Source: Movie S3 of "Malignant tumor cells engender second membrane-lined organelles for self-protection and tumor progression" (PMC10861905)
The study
The authors culture human cancer cell lines in a commercial viscous three-dimensional matrix and examine patient tissue sections. They study the membranes of cancer cells, the immediate surroundings of the cells, and how the cells multiply and move. This movie belongs to the cell culture part.

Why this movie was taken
It is part of the description of how individual cancer cells behave in the matrix. It follows a single MCF-7 cell (human breast cancer line); no drug or genetic treatment is mentioned. The paper describes the imaging as time-lapse differential interference contrast (DIC) microscopy, a transmitted-light method. There is no fluorescent marker, so grey levels reflect optical contrast and not the amount of any molecule. There is one greyscale panel, 433 frames of 282 by 233 pixels. No clock or scale bar is visible in the first and last frames, and the frame interval and pixel size are not given in the text available here.

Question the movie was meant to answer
How do the shape and position of a single cancer cell, and the matrix immediately around it, change over time?

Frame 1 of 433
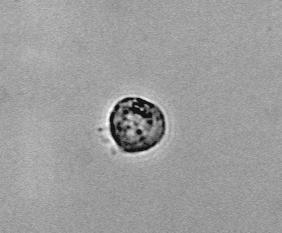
A single MCF-7 cell, a breast cancer cell of epithelial origin, sits alone in a viscous matrix with no neighbour to adhere to. Its shape is set by the plasma membrane and the contractile actin-myosin cortex beneath it, working against internal pressure and the resistance of the matrix. In other work, MCF-7 cells on flat plastic spread and form cohesive islands through E-cadherin junctions. In soft or weakly adhesive surroundings, cells commonly stay round, and some move by blebbing or squeezing rather than crawling. The movie asks whether this cell changes shape, shifts position or alters the matrix at its surface.

For now the cell is compact and nearly round, without a broad lamellipodium or obvious bleb, which suggests that cortical tension dominates over spreading. Slight flattening along two stretches of its edge shows it is not a perfect sphere. Dense granules, probably lipid droplets, lysosomes or other vesicles, fill the cytoplasm and cluster near one of these stretches; the nucleus cannot be outlined with confidence. A few small bodies lie just outside the opposite flattened edge. They could be shed membrane, tips of fine protrusions or matrix debris, and only their later behaviour can separate these. Elsewhere the matrix looks uniform, and one frame cannot reveal any polarity of movement.

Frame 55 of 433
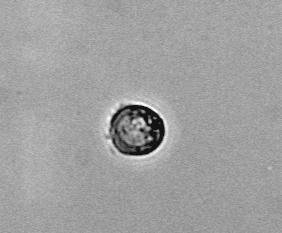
The cell stays rounded but is active inside: its dense granules shift stepwise around the periphery, from one edge to a stretch about a quarter-turn away, where they now form a thick crescent. Either the cell is rolling within the matrix or its cytoskeleton is transporting and repacking organelles; the granules also change their arrangement, so rotation alone probably does not explain it. The outside bodies do not travel around with them, arguing against those bodies being firmly fixed to a rolling surface.

The cortex also yields locally. A pale, granule-poor cap lifts one edge early on and flattens again, and late in the interval a brief burst of pale swellings, probably blebs, rises on the side facing the bodies and on the neighbouring flank, then is gone within a few frames. The cell body wobbles by up to about a sixth of its diameter without sustained migration. It first draws slightly away from the bodies, then turns back around the time of this burst and closes most of the gap, while the outline becomes mildly oval. The darker rim suggests a focus or height change contributes. The timing hints that weakened cortex on that side lets the cell shift that way, but one coincidence cannot show it; loosely tethered debris or membrane both remain possible for the bodies.

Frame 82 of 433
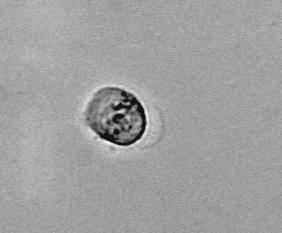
The cell has polarised and begun directed movement, replacing its earlier wobble: front and rear advance steadily together, carrying it nearly half a diameter. A smooth, granule-poor bulge leads, while granules stay mostly toward the rear, so the earlier crescent marked what became the trailing side. The broad, rounded front, without a visible thin lamellipodium, suggests pressure-driven advance with actomyosin contraction behind, but DIC cannot show those forces.

As the rear withdraws, it leaves a faint curved boundary that stays where the cell's edge used to lie while the gap widens. An optical fringe should follow the cell, so this is probably a real structure: the wall of a cavity the matrix has not refilled, or a layer of membrane or pericellular material left behind. Its composition is unknown.

The cell also slides past one of the small outside bodies, which barely moves, favouring attachment to the surroundings over firm attachment to the cell.

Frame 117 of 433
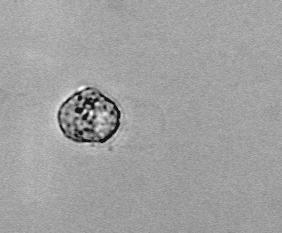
The cell keeps advancing in the same direction, nearly another half diameter, in an inchworm-like sequence. The front bulges forward first, lengthening the cell; a waist then separates a smooth leading lobe from a granular rear lobe, and the rear draws in as the waist relaxes and the cell rounds. The waist moves forward with the cell, so it is probably a band of cortical contraction rather than a fixed gap in the matrix. It relaxes without splitting the cell, which argues against cytokinesis.

Granules gather across this waist, then scatter into the former smooth lobe while the rear clears, consistent with cytoplasm flowing forward. A brief notch on the opposite flank and a scalloped rear edge suggest the cortex is still contracting locally.

The curved boundary behind the cell stays in place but fades, as a slowly closing cavity or dispersing deposit might, although a focus change could contribute. The larger outside body also stays put as the cell passes, strengthening the case that it is held by the matrix.

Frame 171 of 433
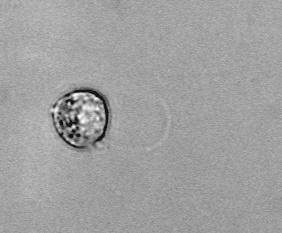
The cell's advance stalls: the rear draws in over the first half of the interval, carrying the cell forward by only about a seventh of its diameter, and then front and rear hold position. The cortex stays active. A smooth, granule-poor cap swells on one flank, ending at a sharp shoulder beside the rear, and is gone by the end. It resembles a broad bleb that was retracted, and because it points across the path it adds no forward progress. Granules now crowd the leading half and the rear is clearer, the reverse of the arrangement when migration began, so granule position does not reliably mark the rear.

The boundary left behind reappears in place, now a cell-wide U opening toward the cell. This corrects my suggestion that it was closing or dispersing; its fading was more likely a focus effect. The cell has left a lasting trace, either a cavity wall or deposited material. A small knob at the rear, near the fixed outside body, could be a bleb or a membrane tether.

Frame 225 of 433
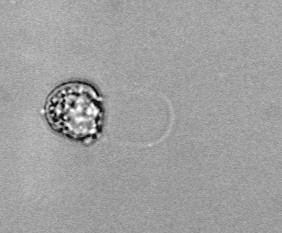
The cell blebs repeatedly but only creeps: measured against the boundary it left behind, it gains only about a fifth of its diameter, in small back-and-forth steps. Bright, round knobs break out around much of its edge. Two or more swell beside the rear at the start, the larger growing over about three frames before it disappears; others follow on the front half, on the flank in a cluster, and on the rear shoulder, and most are gone within one to three frames. This fits membrane lifting off the cortex under pressure and being drawn back as cortex rebuilds. Broader shoulders also come and go on either flank. Protrusions scattered in this way probably vent pressure without adding up to efficient travel.

By the end the cell again looks polarised, with a domed front rimmed by clear cytoplasm and a flattened, scalloped rear, where contraction is probably stronger. Granules stay mainly in the leading half.

The trace is now easier to follow, with faint side arms running toward the cell from the curved end, about one cell-width apart. This fits the outline of a tunnel or sheath along the path, though sharper focus may help. Its persistence shows that the matrix does not quickly erase it, but does not distinguish cavity wall from deposited material.

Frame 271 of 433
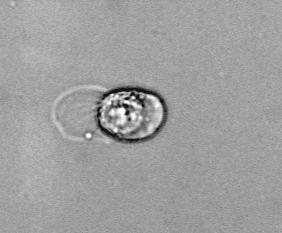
The cell reverses polarity and travels back into the space it had vacated, covering about one cell diameter. A series of round blebs bursts from the former rear into the trace, each gone within a frame or two. A tapered protrusion follows, then a smooth, granule-poor lobe that lengthens the cell while dark granules crowd the new trailing end. The rear then draws in and the cell shortens to an oval, the earlier bulge-and-retract cycle run backward, presumably with cortical contraction shifted to the opposite end.

As the tapered tip nears the old curved boundary, that boundary moves in to meet it, by about a fifth of a cell diameter in some six frames, before the cell body reaches it; the front then rounds up against it and pushes back outward. The boundary is therefore a deformable layer mechanically coupled to the cell, perhaps through a fine tether or by fluid displacement, and not a rigid cavity wall. The return runs about twice as fast as the outward run, which favours a preformed, low-resistance space, although the wall could still be lined with deposited material.

The departing end now leaves a matching curve, so the cell seems to occupy an elongated capsule. Faint streaks between this curve and the retreating rear may be membrane tethers. The bright body at the capsule's edge stays put, so it is held there rather than carried along by the cell.

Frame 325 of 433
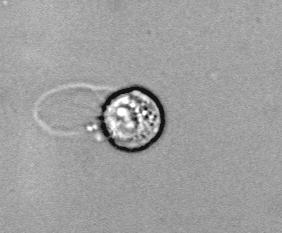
The cell stops its return and rounds up, staying near one end of its capsule. The smooth front fills with granules as the cell shortens and widens, suggesting cytoplasm mixing back as cortical tension becomes more even. Rounding for division is possible, but no chromosomes or furrow are visible.

On the way the cortex remains active: the cell turns briefly pear-shaped, leans toward one flank, and throws out a row of small knobs and one larger round one at its rear before that edge smooths. A thin boundary then continues alongside the cell, separate from its edge, strengthening the view that the cell sits within a sheath or cavity. Its present width exceeds that of the vacated part, so the wall probably yields.

The vacated end moves slowly away from the cell, by about a third of a cell diameter. Background specks on that side drift the same way by roughly half to three-quarters as much, so flow of the surrounding matrix probably carries most of this slide, and only the remainder suggests that the capsule itself deforms. The bright body shifts toward the cell, against that drift, meets the rear knobs and now sits beside smaller bodies. This revises my claim that it was held in place: a membrane tether probably links it to the cell.

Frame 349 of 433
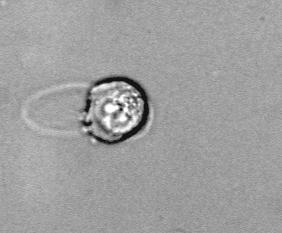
The cell ends its pause and appears to repolarise again, moving back toward the vacated part of its capsule. It first holds position while its cortex flexes: one flank flattens and a small bleb-like knob briefly rises on the opposite side. It then advances about a quarter of its diameter and lines up with the capsule's axis. The new front is blunt and scalloped, with a granule-poor zone behind it, while dark granules crowd the opposite half. Rounding was therefore probably a pause between polarity switches, and there is still no sign of division.

Behind the retreating edge a thin curved wall comes into view, so boundaries now flank the cell at both ends. It lies well inside the point the cell's edge had reached, so the wall either sprang back as the cell left or had been drawn in with it. The vacated end keeps sliding outward even while the cell is still. The nearest background specks move the same way by nearly as much, while those on the far side of the cell barely move or go the other way, so the matrix itself is stretching or flowing and probably carries this end along. The slide is therefore poor evidence for a sheath moving on its own. The small bodies shift the same way, but less, until the cell reaches them.

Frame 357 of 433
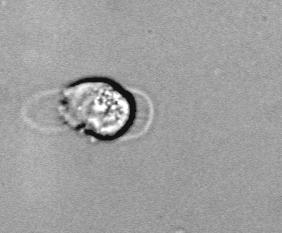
The cell confirms its new polarity and accelerates into the vacated part of its capsule. Its front advances by nearly half a cell diameter while its rear follows by about half that distance, so the cell stretches into an oval. The leading lobe is granule-poor, and the dark granules stay in the trailing half, consistent with clear cytoplasm being pushed forward before the bulk of the cell catches up.

This front differs from the earlier smooth bulges: it is scalloped, and fine projections reach briefly ahead of it. These could be small blebs, actin-based protrusions or membrane tethers to material in the capsule. The bright bodies barely move as the lobe passes and indents beside them, so the cell is not simply pushing them ahead.

Behind the cell, the full curved wall is now exposed, and both capsule ends hold nearly still. The background specks near the vacated end have also almost stopped, which fits its earlier slide having been mostly matrix flow. The capsule narrows slightly ahead of the front, perhaps drawn inward by the cell, which would fit a flexible sheath.

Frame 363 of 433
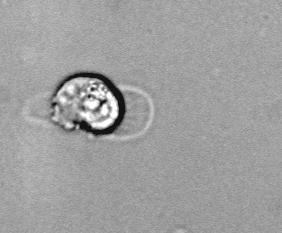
The cell keeps moving into the vacated part of its capsule, but its rear now catches up: the rear draws in steadily by about a sixth of a diameter, while the front gains less, slightly retreats and holds. The cell shortens from an oval, as in its earlier cycles.

Just before the front halts, it throws out a cluster of small, round knobs that fill and disappear within about a frame. Their shape and rapid retraction fit blebs, where pressure lifts membrane off the cortex until actomyosin rebuilds beneath it. This makes blebs a likely source of the earlier scalloping too, although actin protrusions are not excluded.

Ahead of the cell, the capsule narrows to a funnel while its tip barely moves, strengthening the case for a flexible sheath, perhaps pulled inward by the front. The flank notch stays beside the bright bodies as the cell slides by, suggesting a local attachment or constriction. Faint streaks in the space behind could be membrane tethers or wall folds.

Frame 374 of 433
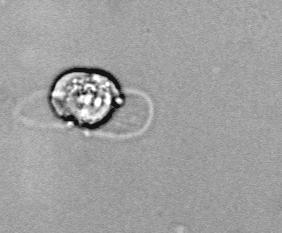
The cell's advance stalls and its front rebuilds. The scalloped leading edge first draws back slightly and becomes a smooth, continuous cap, as expected if cortical actin is re-forming beneath retracted blebs. The cap then edges forward by less than a tenth of a diameter. Granules spread closer to the front, consistent with cytoplasm mixing forward.

The opposite end then becomes active: where the cell's shoulder meets the capsule wall, a bright point pushes toward the vacated space and quickly rounds into a small knob. It is probably a bleb through locally weakened cortex, though a tether pulling on the membrane could also draw out the initial point. A similar bleb preceded the earlier reversal, but the cell has not reversed here.

The capsule tip ahead extends outward by roughly a tenth of a diameter without the cell touching it, while the other end holds, so the capsule lengthens rather than simply shifting. The wall may be relaxing from inward pull, or matrix flow may stretch it. The bright bodies move with the nearby wall, favouring attachment there.

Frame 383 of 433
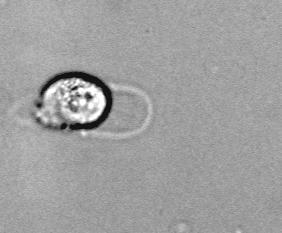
The cell resolves the competition between its two ends in favour of its existing direction. The rear bleb shrinks to a point and is absorbed, leaving a smooth, rounded rear, as expected if actomyosin has rebuilt beneath the membrane. A rear bleb therefore does not by itself predict reversal.

The front then takes over. A small knob appears first, followed by a short projection hugging one capsule wall, which broadens into a scalloped, granule-poor lobe. The front gains roughly a quarter of a cell diameter and the rear follows by about half that, while granules remain mostly in the rounded trailing mass. This fits cytoplasm being pushed through a weakened patch of front cortex, though actin-driven protrusion could contribute.

The lobe enters the narrowing funnel off-centre, so the wall probably guides it. The capsule tip keeps creeping outward before contact while the opposite end holds, so direct pushing by the front does not explain its lengthening. The flank notch persists where the nearer bright body lay, again suggesting a local attachment or constriction.

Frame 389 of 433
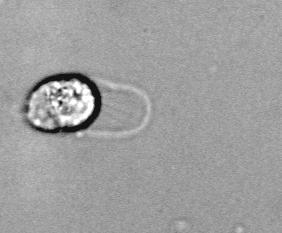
The cell turns its narrow leading lobe into a broad, rounded front, then brings the rest of the body along. The front and rear each gain about a sixth of a cell diameter, so the cell moves without net lengthening. The rear draws in steadily while the scalloped lobe first smooths, then pushes out small bright knobs. One rounds up at the funnel-side tip and disappears as the front becomes a smooth cap. This fits repeated blebbing and cortical repair, with rear contraction probably helping to drive cytoplasm into the lobe.

The lobe broadens where the capsule had narrowed, so the funnel is not a rigid barrier; its wall probably yields to the cell. The flank notch shallows and the cell slides forward past it, favouring a local, relaxing constriction over a furrow of division. The nearby bright body moves slightly with the cell but lags, as a compliant wall attachment would.

The opposite capsule end hardly moves as the vacated space lengthens. Faint streaks there could be tethers or wall folds.

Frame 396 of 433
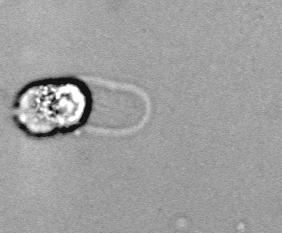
The cell keeps advancing in step: its front gains about a sixth of a diameter and its rear nearly as much, leaving a longer vacated space behind. The leading end bulges beside the funnel-side tip, tapers to a point, then widens into a smooth, granule-poor lobe while the rear briefly flattens. This fits rear contraction pushing fluid cytoplasm forward and the front cortex re-forming around the swelling, though neither force is visible directly.

At the front's tip, the rim stays interrupted by a narrow cleft with a faint bright streak. It could be a tether to the capsule tip or the seam between two blebs.

The flank notch deepens again, correcting my suggestion that it was relaxing. It barely moves forward as the cell slides past, while granules gather at its level, so a local wall constriction squeezing the body remains likelier than a division furrow. The bright body and far capsule end also hold nearly still, so the cell is moving within its sheath rather than dragging it along.

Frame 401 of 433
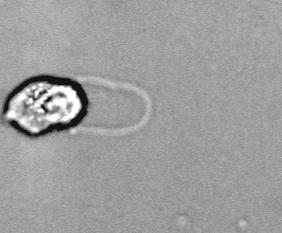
The cell keeps its polarity and pushes its front ahead faster than its rear follows. The front gains about a sixth of a cell diameter and the rear less than half that, so the body lengthens slightly into an asymmetric, wedge-like shape.

The cleft at the tip sharpens into a point. Bright knobs then open small gaps in the rim between this point and the notched flank, and one gap migrates along the rim before the edge seals. Only the tip knob persists, while the other side of the front smooths into a dome. This fits serial blebbing from a locally weakened cortex, with actomyosin repairing each patch. No strand is now clear ahead of the point, which weakens the tether explanation.

The nearer bright body moves forward about as far as the rear while the far capsule end holds, so I overstated its fixity last time: the nearby wall probably gives, or a tether drags it. A slight kink in the opposite wall also fits a flexible sheath.

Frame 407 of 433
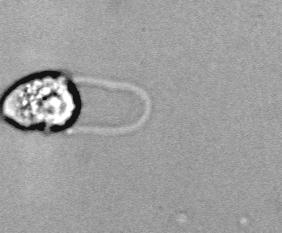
The cell keeps its polarity, and its activity spreads from the front to the flanks. The rear draws in steadily by about a tenth of a diameter, slightly faster than before, so the cell shows no sign of slowing. The front gains at least a little, but it now reaches the edge of the view, so its advance cannot be measured fully. The body becomes a teardrop with a narrow leading end and a broad, rounded rear, and the tip knob smooths into the taper.

Partway through, the rim opens at the flank notch, and a small knob pushes out there. Another gap then opens on the opposite rear shoulder, where the cell meets the capsule wall. These are probably blebs through weakened cortex, pressurised by rear contraction, although tethers to the wall could draw the membrane out. The notch shallows as its knob appears, so any constriction there is releasing, again arguing against a division furrow.

Granules spread rearward, suggesting internal mixing. The far capsule end stays nearly still, so the vacated space lengthens mainly because the cell is leaving.

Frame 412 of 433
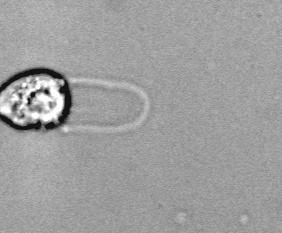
The cell keeps leaving its capsule, and its rear draws in steadily by roughly an eighth of a diameter, a little faster toward the end. The front has now passed out of view, so neither its advance nor any change in cell length can be measured.

The bleb on the rear shoulder completes a cycle while the cell advances. A bright knob fills the rim gap, pushes out where the cell meets the capsule wall, then withdraws as the rim closes, consistent with actomyosin rebuilding beneath it. A smaller knob then indents the same shoulder without breaking through, so that cortex is probably still weak.

The gap at the flank notch behaves differently: it persists throughout. It and the nearby bright body move forward together, less than half as far as the rear, so the cell slides past both. This weakens my reading of the gap as a transient bleb and favours a tether or constriction on a yielding patch of wall. The far capsule end still holds nearly still.

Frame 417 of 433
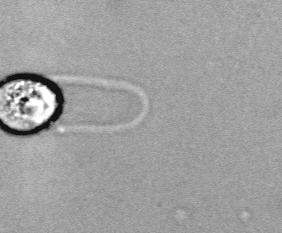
The cell keeps its direction and rounds out the tapered part still in view, while its rear draws in steadily by about an eighth of a diameter. Midway, a bright, granule-poor knob swells on the notched flank, ahead of the notch, and within about a frame merges into a smooth, broad contour. This fits a bleb that is filled by cytoplasm and incorporated rather than retracted, probably fed by rear contraction. The body now bulges beyond the line of the wall on this flank and draws in on the other, so the wall yields or ends here.

The rear shoulder smooths as its cortex presumably reseals, and the rear becomes slightly pointed and poorer in granules. The flank gap breaks into smaller ones and closes, leaving only a rough patch beside the bright body. I therefore overstated its persistence: any constriction has relaxed, and a division furrow is again unlikely. The bright body follows about half as far as the rear, while the far capsule end barely moves.

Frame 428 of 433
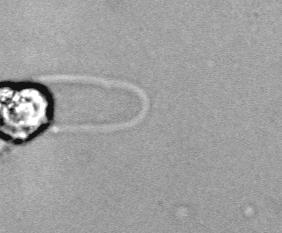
The cell keeps its rear drawing in, by roughly a seventh of a diameter and slower toward the end, but its body now turns off the capsule's axis. One flank flattens and then folds into a deepening notch, while the flank beside the bright body bulges further beyond the wall line. This resembles the earlier waist of cortical contraction, probably squeezing cytoplasm sideways; with the front out of view, an early division furrow cannot be excluded.

The bulging flank then breaks into a row of small knobs, and most of its rim reseals into an angular edge, as expected of blebs repaired by actomyosin. A rough streak appears outside it, possibly a protrusion or shed membrane.

Where the notched flank recedes, the capsule wall stays in place and becomes newly exposed, showing it is separate from the cell surface. The bright body follows somewhat over half as far as the rear, while the far end holds, again favouring a locally yielding wall or a tether.

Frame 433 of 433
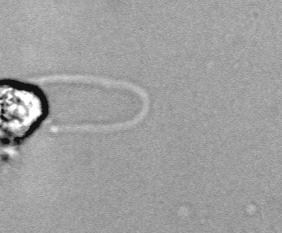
The cell ends the movie still leaving its capsule, its rear drawing in by about a tenth of a diameter. The opposite flank's notch opens into a smooth slope instead of deepening, so it was probably another transient contraction, and the division furrow I left open is now less likely.

At the rear shoulder the rim opens, and a small knob points straight at the bright body, then vanishes within about a frame as the edge seals. A bleb would do this, but the aim also suits a membrane tether pulled taut and then released. The body afterwards sits clear of the cell and follows only about a third as far as the rear, so any remaining link is weak.

On the bulging flank, the rough streak becomes a bright and dark structure beside breaks in the rim, outside the line of the wall. It could be blebs, shed membrane or outside material. The vacated capsule keeps its shape and its far end holds, so the trace does not need the cell inside to support it; whether it is cavity wall or deposited material remains unresolved.

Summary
A single MCF-7 cell moves by cycles of bulging and drawing in, without neighbours or a lasting lamellipodium. Granule-poor cytoplasm fills a rounded or blebbing front, then the rear follows. This fits actomyosin pressure pushing fluid through weakened cortex, although DIC shows no forces. With no clock, times are frame numbers.

The cell first stays round and wobbles, with brief pale blebs (1–55), then polarises and advances with a transient waist (82–117). It slows to a creep while blebbing in many directions (171–225), leaving a persistent cell-wide curved boundary. By 271 it has reversed about one diameter into that space, roughly twice as fast as it left, and the boundary is drawn in to meet its tip (253–259). It rounds up (325), then repolarises toward the vacated part (349–357). From there it advances in pulses, with knobs forming and vanishing within about a frame (363–401), until its front leaves view (407–433). The vacated capsule behind it keeps its outline; no division is seen.

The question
The movie answers the question partly. Shape and position are clear: the cell alternates between round, waisted, oval and teardrop forms, blebs repeatedly, and reverses direction twice (1, 117, 225, 271, 349–401), until its front leaves view. Its surroundings also change: a boundary stays where its edge used to lie (82, 225) and becomes an elongated, cell-wide outline that yields, narrows and lengthens locally (253–259, 363–433). It remains after the cell withdraws, so it is not merely an edge fringe. The matrix itself drifts and stretches, and probably accounts for most of the slow slide of the vacated end (271–349). DIC cannot tell whether the outline is cavity wall, shed membrane or pericellular material, and changing focus limits judgements of its thickness. One cell cannot show how typical this is.

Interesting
Both runs through the existing trace (235–271 and 342–363) are about twice as fast as the first run into fresh matrix (55–117). The trace may be a reusable low-resistance track, much as cancer cells in plastic gels open channels and then move through them (PMC6175826); only moderately sure, because the rear is also quick once the front reaches the old tip (409–424). Test: tracked beads and microrheology inside and outside traces, and whether other cells enter them.

The capsule behaves as a flexible layer coupled to the cell: one end is pulled in before the cell body touches it (253–259), the other extends ahead of contact (374–383), and its walls stand without the cell inside (433). The authors' captions for companion movies describe a membrane, the cytocapsula, around other cells; this movie cannot test its composition. Fairly sure it is a real structure. Test: membrane dye, hyaluronan and matrix-protein labels, hyaluronidase treatment and electron microscopy.

Blebs at the rear do not by themselves set direction: a series preceded reversal (239–245), but earlier ones came during the creep (172–174) and another was absorbed while the cell kept going (374–383). Polarity may depend on which end sustains weak cortex; a tentative idea from few events. Test: myosin and actin reporters, local laser weakening of the cortex, and blebbistatin.

